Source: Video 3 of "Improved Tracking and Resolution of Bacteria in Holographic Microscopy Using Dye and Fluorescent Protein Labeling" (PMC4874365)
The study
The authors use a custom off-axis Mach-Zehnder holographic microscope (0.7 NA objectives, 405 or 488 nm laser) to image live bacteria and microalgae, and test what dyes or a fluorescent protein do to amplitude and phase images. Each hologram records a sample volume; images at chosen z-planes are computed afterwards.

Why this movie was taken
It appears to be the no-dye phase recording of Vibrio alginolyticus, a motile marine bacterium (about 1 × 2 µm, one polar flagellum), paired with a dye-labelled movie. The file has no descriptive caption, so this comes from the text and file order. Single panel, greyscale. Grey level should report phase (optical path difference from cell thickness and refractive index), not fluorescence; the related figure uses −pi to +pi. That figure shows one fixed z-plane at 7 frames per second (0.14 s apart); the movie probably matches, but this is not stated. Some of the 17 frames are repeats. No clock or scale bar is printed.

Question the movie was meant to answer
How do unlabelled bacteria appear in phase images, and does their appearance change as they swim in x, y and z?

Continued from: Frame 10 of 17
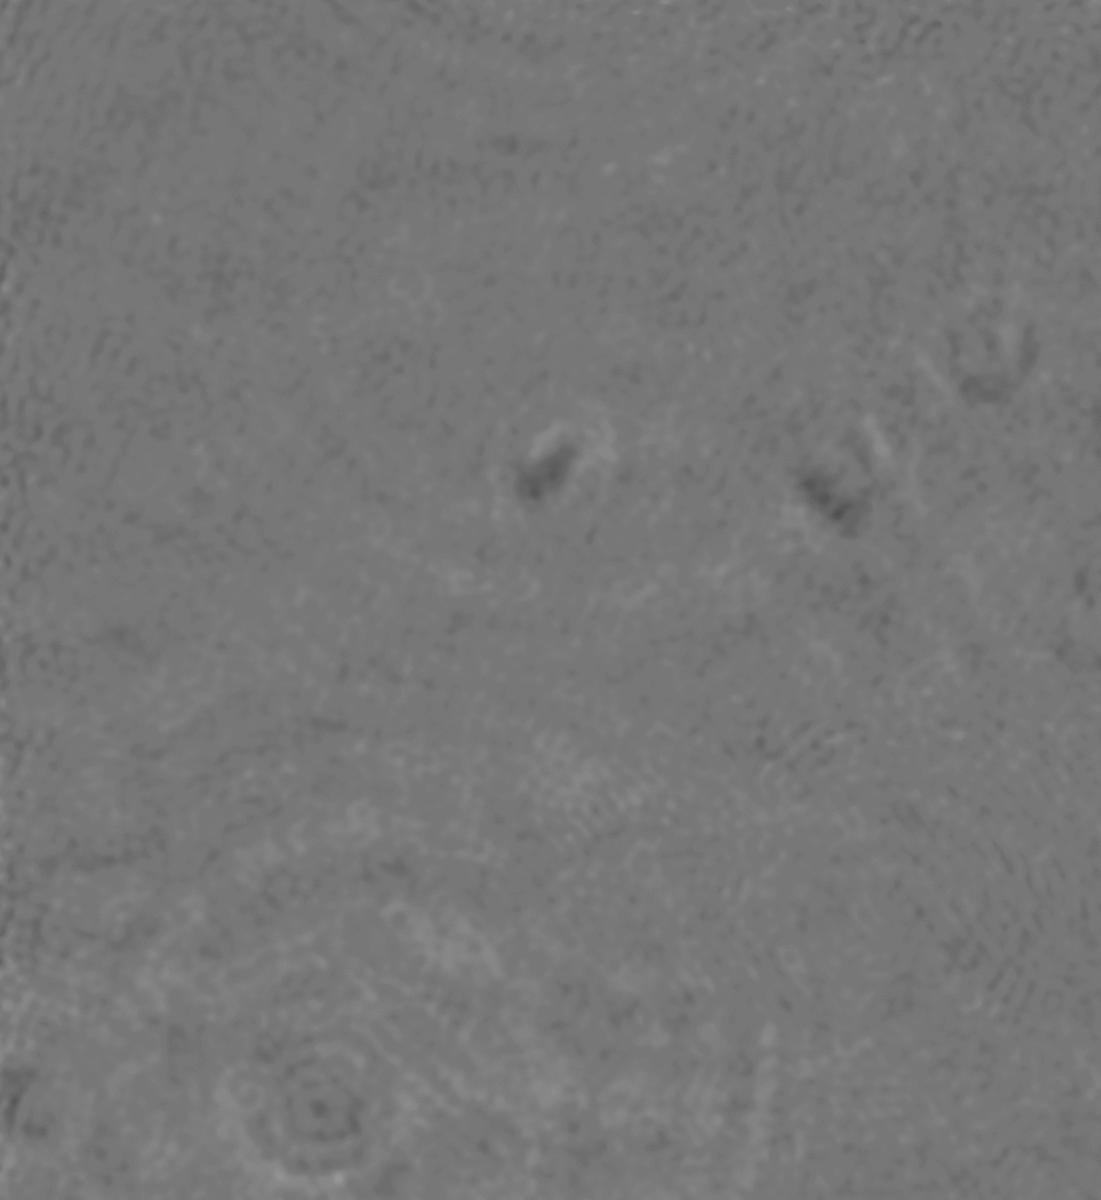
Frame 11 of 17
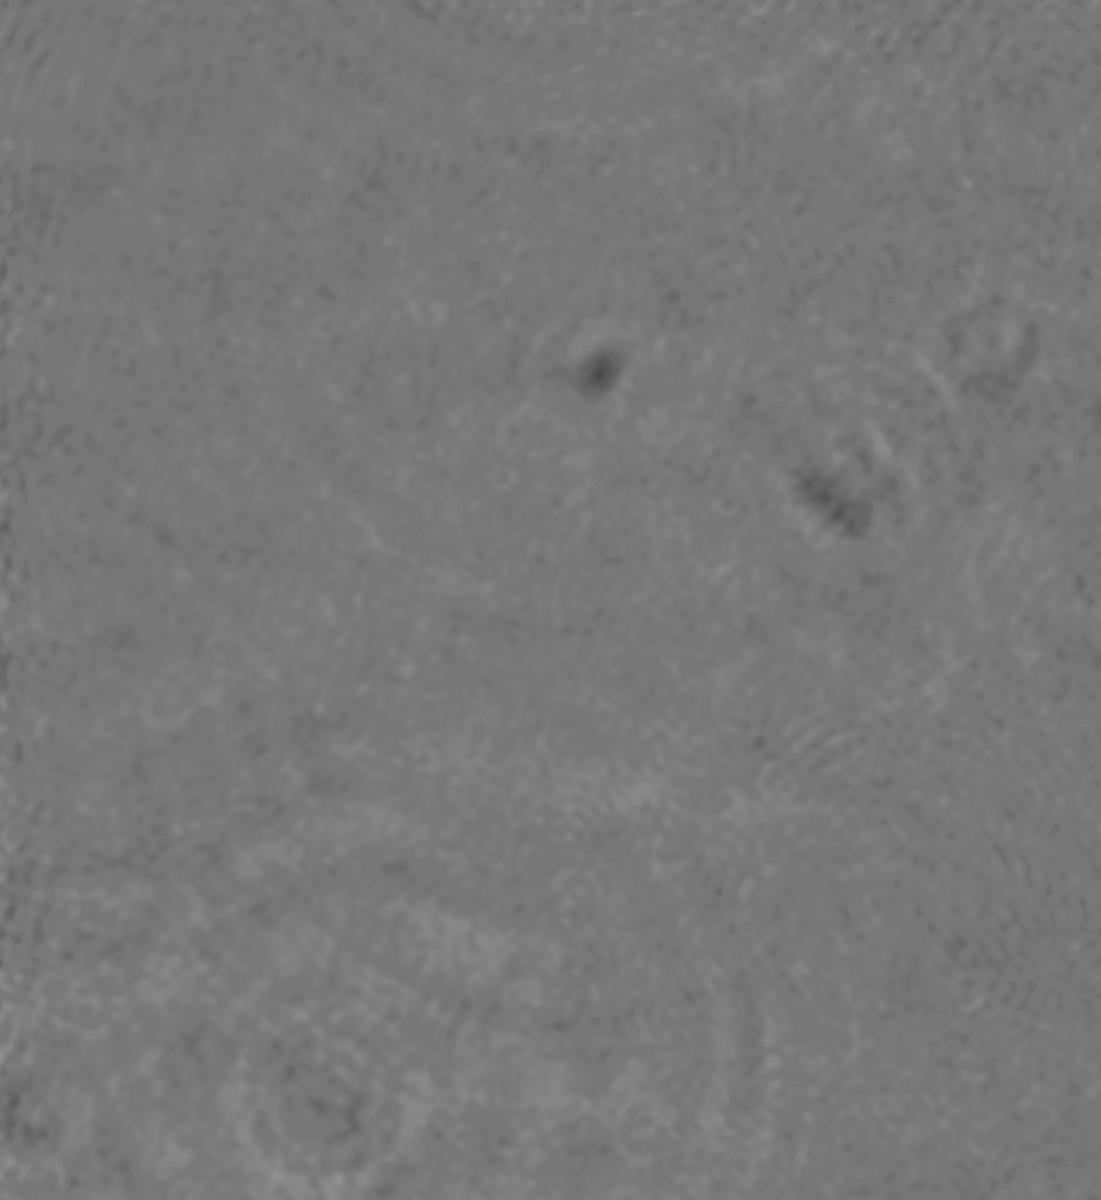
The swimming cell is still under flagellar drive and now probably lies at or very near the reconstructed plane, perhaps with its body tipped toward the optical axis. It advanced about one and a half of its former patch lengths on nearly the same course, with no visible reversal or flick. Its patch is now shorter, rounder and darker at the core, with a weaker bright rim. In what appears to be the amplitude version of this recording, the cell has almost vanished, as a nearly transparent body does when it is in focus. A tipped rod looks shorter and makes light cross more cytoplasm, so the phase delay deepens; sharper focus alone could also explain this. If it is tipped, part of its swimming is vertical. The shortening also makes the earlier length scale, and so the roughly 25 µm/s estimate, less secure. The rounder patch leaves the body axis too uncertain to say whether it has realigned with the path.

The second, faint swimmer has reached the middle of the field, passing on the entry side of the first, with another longer step.

The compact neighbour and upper ring stay in place, so neither shows directed swimming. The distant rings' centre blurs without displacement, continuing its flicker.

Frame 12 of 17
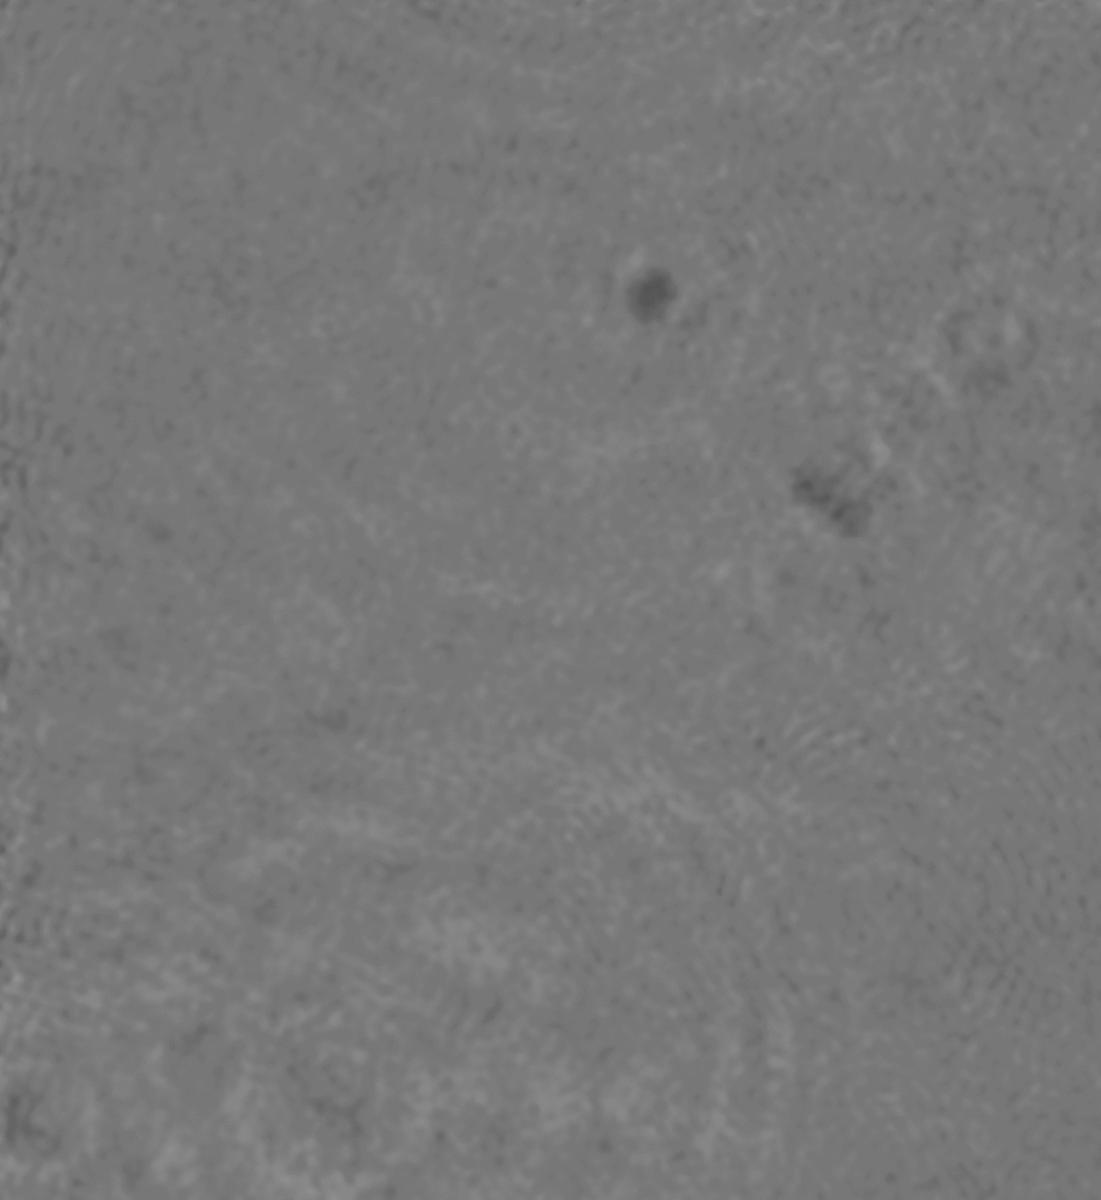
The swimming cell is still under flagellar drive and is probably passing through the reconstructed plane. Its step across the field has shortened to about three quarters of its size two images ago, with no visible reversal or flick. Its patch is now nearly round, slightly broader and slightly paler at the core. In the apparent amplitude version it stays almost invisible, as expected for a transparent body within focus. A rod swimming partly up or down would cover less ground in the plane and look foreshortened, so the shorter step and rounder outline both favour a modest tilt; at unchanged speed the step would fit a path inclined by roughly 40°. A real slowing of the motor would shorten the step too, and one plane cannot separate them. A fully end-on cell is unlikely, since it still moves well over a body width sideways. Its rounded outline no longer shows the body axis.

The second, faint swimmer continues across the field with an undiminished step, now about twice the first cell's.

The compact neighbour and upper ring lose some contrast but hold position, as do the fading distant rings, so none shows directed swimming.

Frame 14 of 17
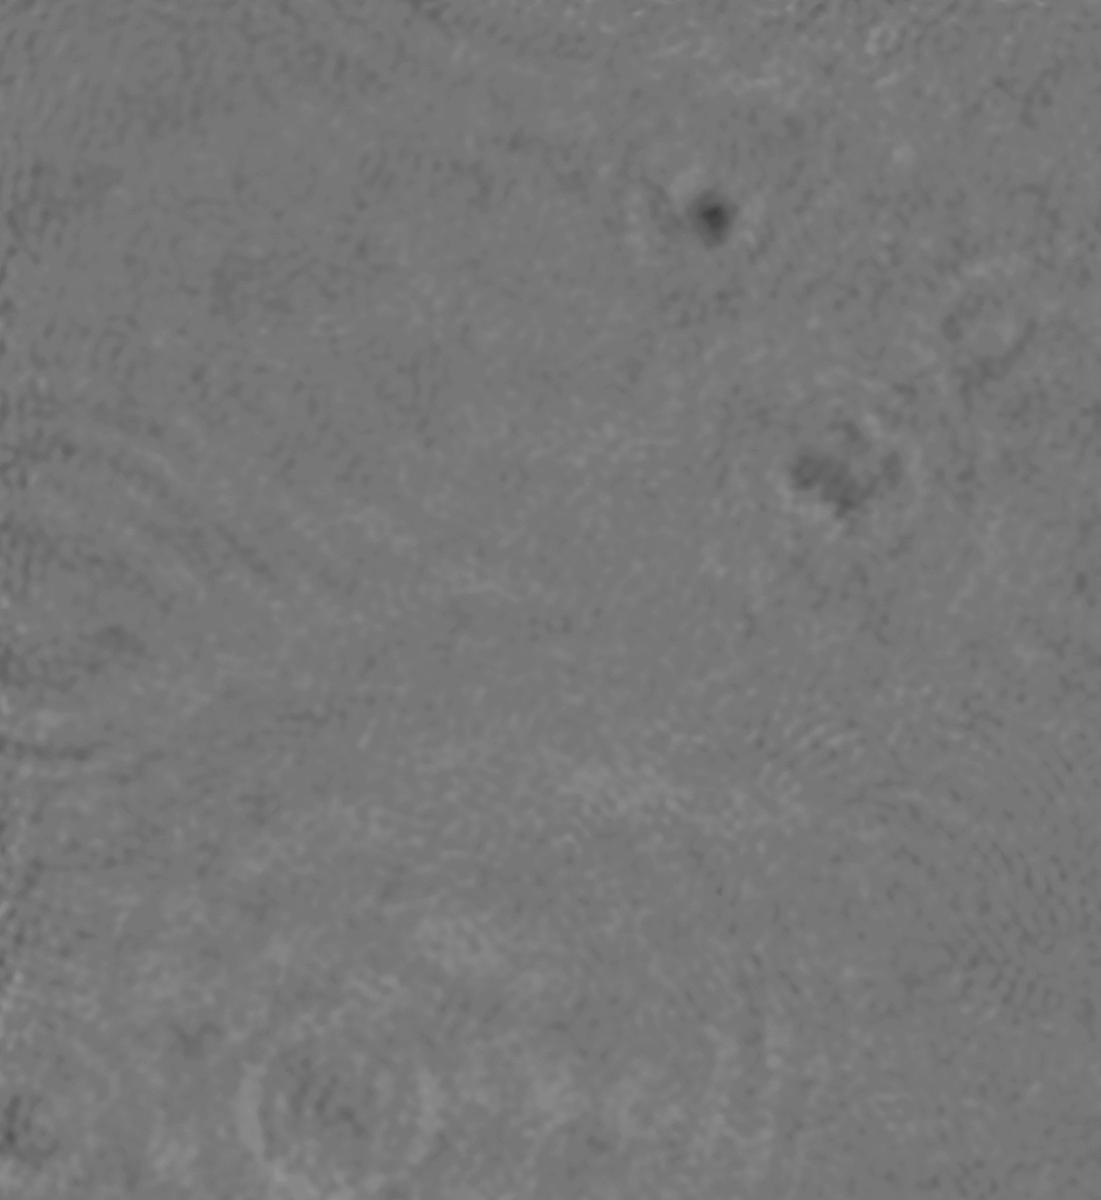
The swimming cell is still under flagellar drive and has probably just crossed the reconstructed plane. It advanced about two of its present patch diameters on nearly the same course, again a shorter step than its early ones, with no visible reversal or flick. Its patch is compact, with the darkest core so far. In the apparent amplitude version, the same cell has changed from bright, through nearly invisible, to dark, the reversal expected when a transparent body passes from one side of focus to the other. A modest tilt, which lengthens the light path through cytoplasm, could add to the deep phase delay and would fit the short step.

Another swimmer may be entering from the side opposite the compact neighbour. Part of a disc about four times as wide as the first swimmer's patch has appeared at the edge, with nested arcs and a dark rim streak, as expected for a cell well out of focus. The earlier faint swimmer is now barely traceable as it moves off.

The compact neighbour jogs sideways by a fraction of its width, turns slightly and shows a faint extra lobe. The upper ring moves much less and the wide rings not at all, so this is not shared drift and fits an attached cell rocking. The distant rings regain contrast in place.

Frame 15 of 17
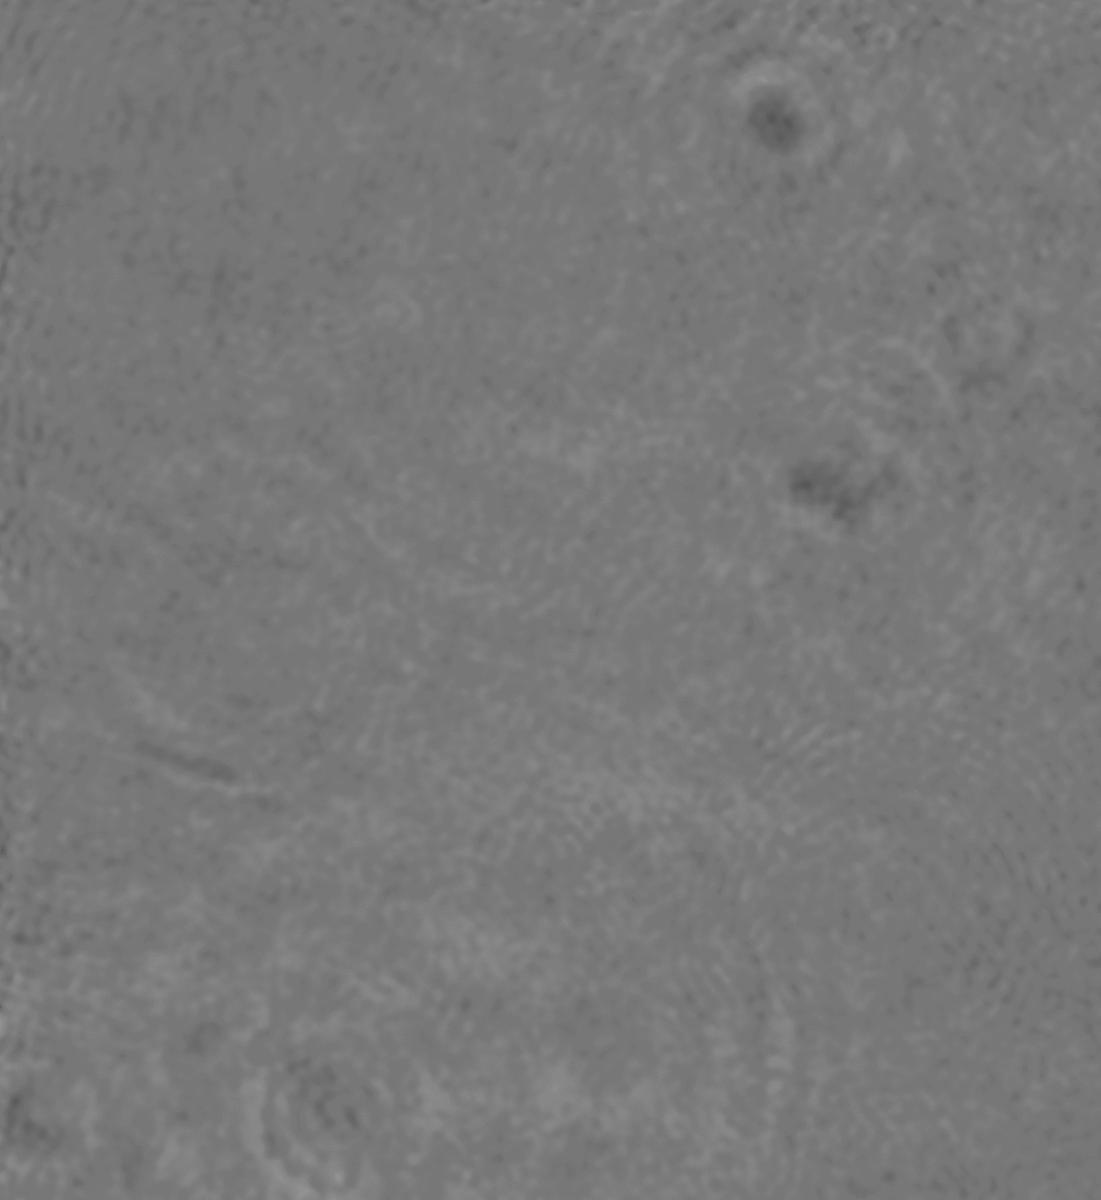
The swimming cell is still under flagellar drive and is now moving away from the reconstructed plane. It advanced about two of its former patch diameters on broadly the same course, a step longer again than the last two, with no visible reversal or flick. Its patch has become broader and paler at the core, and a bright ring now surrounds it, most clearly on its leading side. Spreading plus a ring is a good sign of defocus, and the cell stays dark in the apparent amplitude version, as it should on the far side of the plane. This fits a small vertical component to its path.

The swimmer that appeared at the field's edge is now clearly inside it. The thin dark streak is the lower rim of its broad disc, not a body, and disc and streak have moved inward together by about one and a half of the first swimmer's steps. A cell well out of focus and driven by its flagellum explains this best. The earlier faint swimmer can no longer be followed with confidence.

The compact neighbour, upper ring and distant rings stay near their places. The neighbour's extra lobe has faded, but its long axis remains turned by about 10° from two images ago, so it probably did rock.

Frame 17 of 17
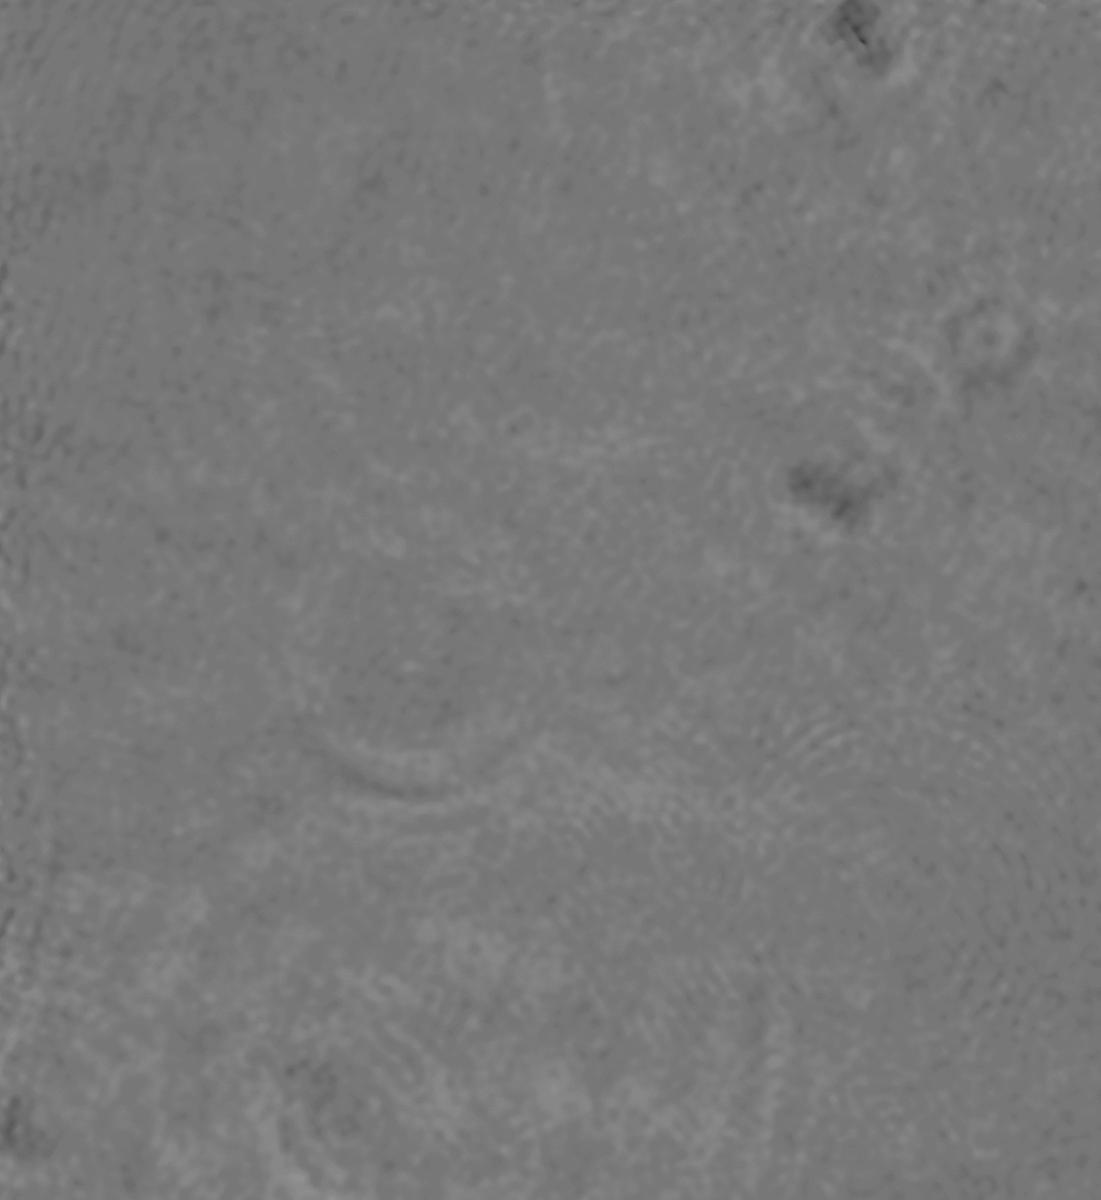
The swimming cell is still under flagellar drive as it reaches the edge of the field, having advanced about two patch diameters on much the same course, with no visible reversal or flick. Its patch has darkened again and its surrounding ring has broken up, but the edge cuts off the pattern and may distort its phase, hiding the body axis. The cell is still dark in the apparent amplitude version, so there is no sign that it has turned back through the plane.

The newly arrived swimmer keeps going at the same pace, its broad disc and nested rim arcs now far into the field. The rim has not widened, so the larger step, nearly one and a half times the first swimmer's, is real movement by a cell well out of focus, at a nearly constant depth.

The compact neighbour stays put, and the upper ring regains contrast in place, so neither swims. Across the movie, the unlabelled swimmer was traceable by phase alone, its appearance changing far faster than its dry mass could.

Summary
The cells are probably unlabelled Vibrio alginolyticus. In other work, sodium ions drive each cell's single polar flagellum, and reversing its motor switches between forward and backward swimming. Here cytoplasm denser than the medium delays light and makes the cells visible; the flagellum is not seen.

One cell, starting as a small banded patch in frame 1, crossed the field by frame 17. The repeats fit a 7-per-second recording padded to 10 per second, so its 12 distinct images span about 1.6 s. The cell made large steps without a visible reversal or flick, far beyond diffusion. It appeared as a small ring (frames 2–5), two bands (frame 7), a compact elongated patch (frame 10), a rounder one (frames 11–14), a patch with a bright halo (frame 15), and a dark patch at the edge (frame 17). The compact neighbour stayed put but rocked, the upper ring drifted slightly, and the distant rings flickered in place. Two more swimmers, far out of focus, crossed as broad discs: a very faint one from frame 7, firmly traceable to frame 12, and a clearer one entering at frame 14.

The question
Largely answered for visibility, partly for depth. Unlabelled bacteria are visible in phase, but weakly: as compact dark patches near the reconstructed plane (frames 10–14), as small rings slightly away from it (frames 2–5), and as broad faint discs far from it. The swimmer's appearance changes while it moves, too fast for growth or dry-mass change. Steady passage through the plane around frames 11–12 explains most of the sequence. What appears to be the amplitude version of this recording shows the same cell bright before, nearly invisible then, and dark after. Another phase recording from the paper shows a swimmer going from dark ring to dark spot to widening rings. One plane still cannot give the direction of z motion or fully separate depth from tilt. The effect of dye cannot be judged, because the other files' labelling and grey scaling are not stated.

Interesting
The swimmer's path bends smoothly. Its heading turned about 53° between the first step and frame 7, in equal turns of 17–19° per image, then eased back by nearly 30° by frame 17. Flicks average about 90° (PMC4640873), so this is probably a curved run. A nearby surface, a helical path or rotational diffusion could cause it; the change of sense argues against simple circling at one wall. Three-dimensional tracking from all z-planes, near and far from glass, would test it.

The swimmer's steps across the plane shortened by about a quarter as it passed through focus (frames 12–14), then recovered. Taking the frame 10 patch as 2 µm, it ran at roughly 20–33 µm/s and the two defocused swimmers at nearly 40 µm/s, below the average of about 55 µm/s in other work (PMC4640873). A tilted path or a real slowing could cause the dip; z-tracking would separate them. Confidence in absolute speeds is low without a scale bar.

Non-swimmers may differ. The upper ring's net drift is compatible with free diffusion. The compact neighbour swung its long axis through about 25° and jogged briefly without leaving its place, and in the amplitude version it is two close bright lobes, suggesting an attached, perhaps dividing, cell. Confidence is moderate for rocking and low for division. Longer tracking, gentle flow and a membrane dye would test this.

The swimmer's long axis was about 25° off its path in frame 10. Body wobble against flagellar rotation is possible, but defocus can mimic it. Refocused recordings at hundreds of frames per second, with sodium removed to stop the motor, could test this.

